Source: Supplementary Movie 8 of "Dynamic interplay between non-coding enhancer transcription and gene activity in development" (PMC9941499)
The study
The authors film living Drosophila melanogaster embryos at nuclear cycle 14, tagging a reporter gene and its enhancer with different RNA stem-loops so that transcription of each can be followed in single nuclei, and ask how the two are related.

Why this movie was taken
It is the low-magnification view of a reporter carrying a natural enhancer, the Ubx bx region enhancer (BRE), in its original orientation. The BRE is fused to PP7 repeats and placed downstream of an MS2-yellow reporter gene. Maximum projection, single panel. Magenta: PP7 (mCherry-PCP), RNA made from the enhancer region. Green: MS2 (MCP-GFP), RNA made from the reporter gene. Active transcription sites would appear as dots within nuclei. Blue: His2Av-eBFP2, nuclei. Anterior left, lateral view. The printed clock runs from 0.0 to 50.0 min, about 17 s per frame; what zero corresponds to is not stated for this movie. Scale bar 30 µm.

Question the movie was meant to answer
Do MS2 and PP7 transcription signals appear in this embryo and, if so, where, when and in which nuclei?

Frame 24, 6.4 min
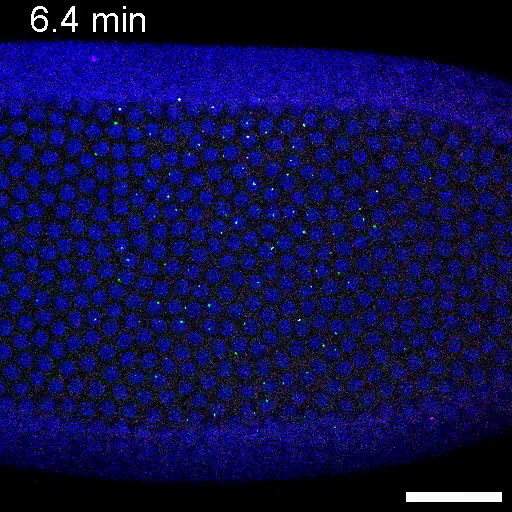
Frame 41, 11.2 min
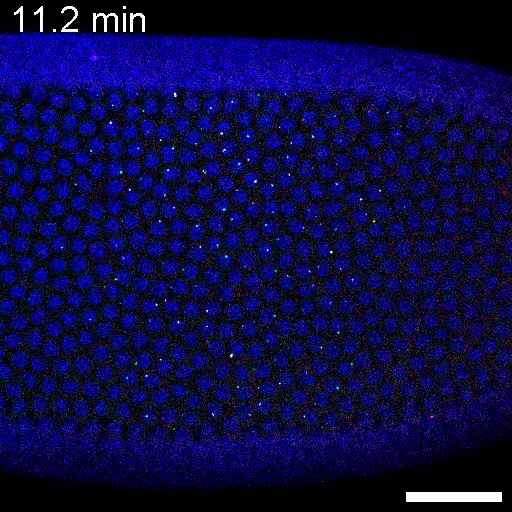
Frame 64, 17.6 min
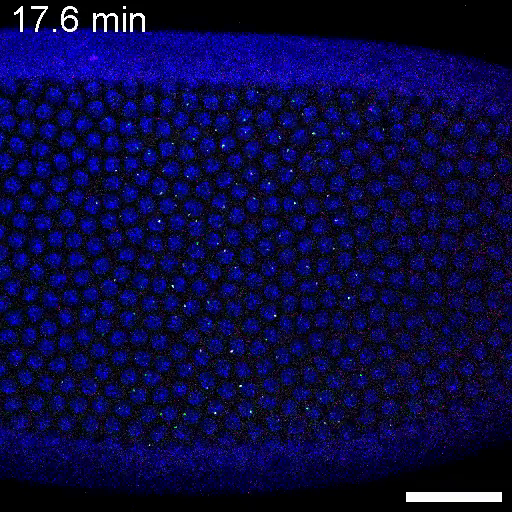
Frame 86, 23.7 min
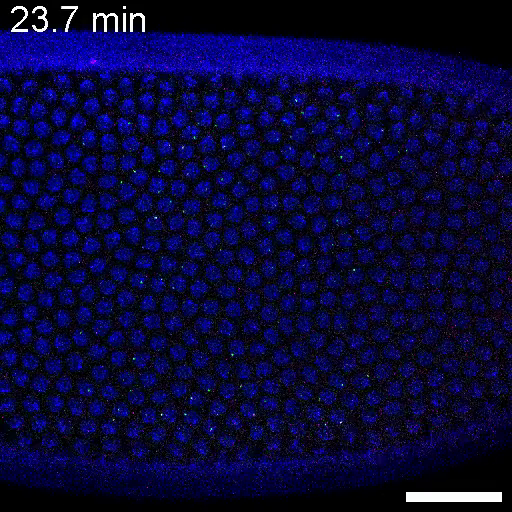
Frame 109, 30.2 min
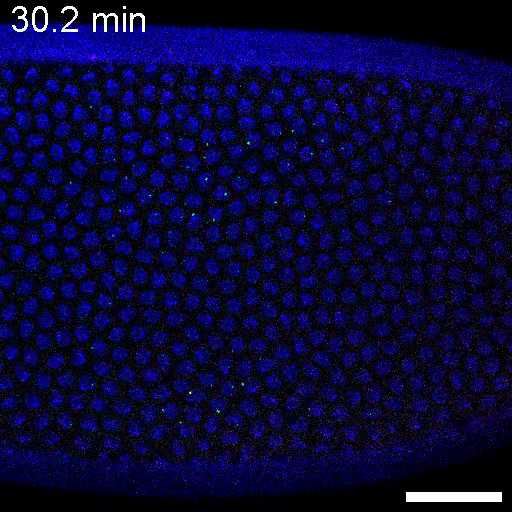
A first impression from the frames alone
Within one active locus the RNA mix appears to cycle from MS2-rich, to both, to PP7-rich. Seen: the long-lived locus carries both RNAs from about 17 to 20 min, is mainly MS2 at 22.6 min, carries both at 23.7 and 24.0 min, and is PP7-tinted at 25.4 min, when neighbouring loci are MS2-rich. The anterior-edge locus goes from both RNAs at 12.6 min to MS2-rich at 14.0 min, then looks PP7-tinted at 15.4 min before it is lost. The notes describe a PP7 lag at first onset and fluctuating mixes, but not this order inside later bursts. Inference: a wave of polymerase passing from yellow into the enhancer region would give this order. A PP7-rich tail would further suggest that yellow RNA is cleaved and released while polymerases downstream still carry PP7 RNA. Alternatively the BRE fires shortly after the promoter. Two loci in a compressed projection are weak evidence, so this is a lead to test.

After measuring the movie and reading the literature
Enhancer RNA signal trails gene by 3.4 minutes
In a movie of one fly embryo carrying the Ubx BRE reporter, 77 of 112 active sites showed the RNA signal assigned to the enhancer 8 to 16 frames (about 2 to 4.5 minutes) after the gene's own signal, as if some polymerases ran on from gene to enhancer, but that cause is untested and the link fades with time.

The tests that would decide the cause need flies not in this paper: a terminator after yellow, no yellow promoter, or tandem PP7 without an enhancer start site. What follows is a measured timing relation with an inferred cause.

The first reader saw one locus change from mixed to MS2-rich, back to mixed, then PP7-tinted. The colours are measurable: PP7/MS2 is 0.87 at frame 62, 0.47 at frame 82, 0.81 at frame 87 and 1.36 at frame 92, with the embryo median near 0.7. But the locus was on throughout, and Movie 8 merges both colours in one compressed panel with strong coupling. Its lag depends on how much green is subtracted from red.

Movie 7 films the same reporter in separate panels, and MS2-only controls show no bleed-through. MS2 comes first; PP7 follows after a median 12 frames, or 3.4 min. In 77 of 112 loci the lag is 8-16 frames, against 18 expected from shuffled pairs; 35 fall outside. In 46 loci with long plateaus, fluctuations of MS2 reappear in PP7 at the same lag. In frames 60-130 the effect is weaker and, with one detrending, no larger than at zero lag.

The PP7-rich ending does not generalise: PP7 goes off later in 33 loci and MS2 in 39, of 77.

The best explanation, inferred, is that polymerases run from yellow through BRE into PP7; about 9 kb in 3.4 min is plausible. Delayed PP7 follows 76% of 89 early sustained MS2 bursts here, with no mean rise in convergent, weak-TSS or two-allele panels.

Several results go against a simple version. The response falls to 37% of 35 and 7% of 28 later bursts, and 65 loci have MS2 alone. The tandem reporter, which should also show run-on, gives a small early rise but partly at once, and its onset and cross-correlation tests are negative. A BRE promoter firing after a set delay only early, or a mixture, remains possible.

The paper plots single nuclei with this order but, in passages read, gives no lag and attributes PP7 to BRE. Its inverted-BRE control also reverses PP7, so it cannot separate the models. Supplementary Figs. 13 and 14 were not viewed. A travel lag on one transcript is known (PMC8162642); what is left as new is the lag between a gene and a supposedly independent enhancer unit.

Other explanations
1. BRE's own promoter fires a set time after the yellow promoter and is competent only early (about 25%). For: CAGE peak at BRE, MS2-only loci and late MS2-only bursts, weak tandem evidence. Against: needs a narrow 3.4-min delay and passing on of plateau fluctuations.
2. Mixture: passing polymerases stimulate BRE initiation, or both sources contribute (about 15%). For: fixed lag with declining gain, and PP7 first in 11% of loci. Not separable here.
3. Channel, codec or detection artefact (about 5% for the Movie 7 lag). For: strong coupling in Movie 8; display-scaled video. Against: separate panels, no bleed in MS2-only controls, lag stable over thresholds, no such lag in convergent, TSS-weak or two-allele panels. For the single PP7-tinted ending in Movie 8, ordinary fluctuation and noise is the best explanation (about 75%).
4. Cleaved yellow RNA leaving a PP7-rich tail: not supported as a rule (33 vs 39 of 77 loci); individual examples exist.
Age-dependent PP7 detection loss could contribute to the fading; +TSS spots fall too (139, 103, 110, 79, 63), though less than BRE (84, 71, 39, 8, 8).

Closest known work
Nearest: PMC8162642 (opened by keyword): 5' MS2 and 3' PP7 on one hunchback reporter transcript in fly embryos; PP7 starts after a travel delay, and MS2 starts falling before PP7. Same: MS2-to-PP7 lag. Differs: one designed transcript; here PP7 is meant to be a separate enhancer unit, and the falling-edge order is not seen. Left as new: the measured lag between the two units in this BRE reporter, and the possible run-on.
PMC13439931 (opened by keyword): eRNA by FISH in fly segmentation enhancers; argues eRNA is driven independently of gene promoters, which favours rival 1; no paired MS2/PP7 lag in the passages read.
PMC10497285 (title and opening only): lncRNA read-through at the BX-C Fub-1 insulator.
Fukaya, Lim and Levine 2017 on elongation rate is cited by the supplement; not found by search, not opened.

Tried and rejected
Raw Movie 8 cross-correlation: zero-lag coupling, unmixing-dependent. PP7 tail as a general ending: rejected. Bleed-through in separate panels: not seen. Tandem reporter as a positive control for read-through: ambiguous, mostly negative. Bleaching as sole cause of late PP7 loss: unlikely but not excluded (different reporter and movie). Anterior-posterior trend in PP7/MS2: flat, 0.61-0.71. MS2-fall and PP7-fall averages: no clean falling-edge lag. Limits: display-scaled compressed video, one embryo per panel, tracking conditioned on visible spots, plateau null from other loci in the same embryo, no null for late-rise pairings.

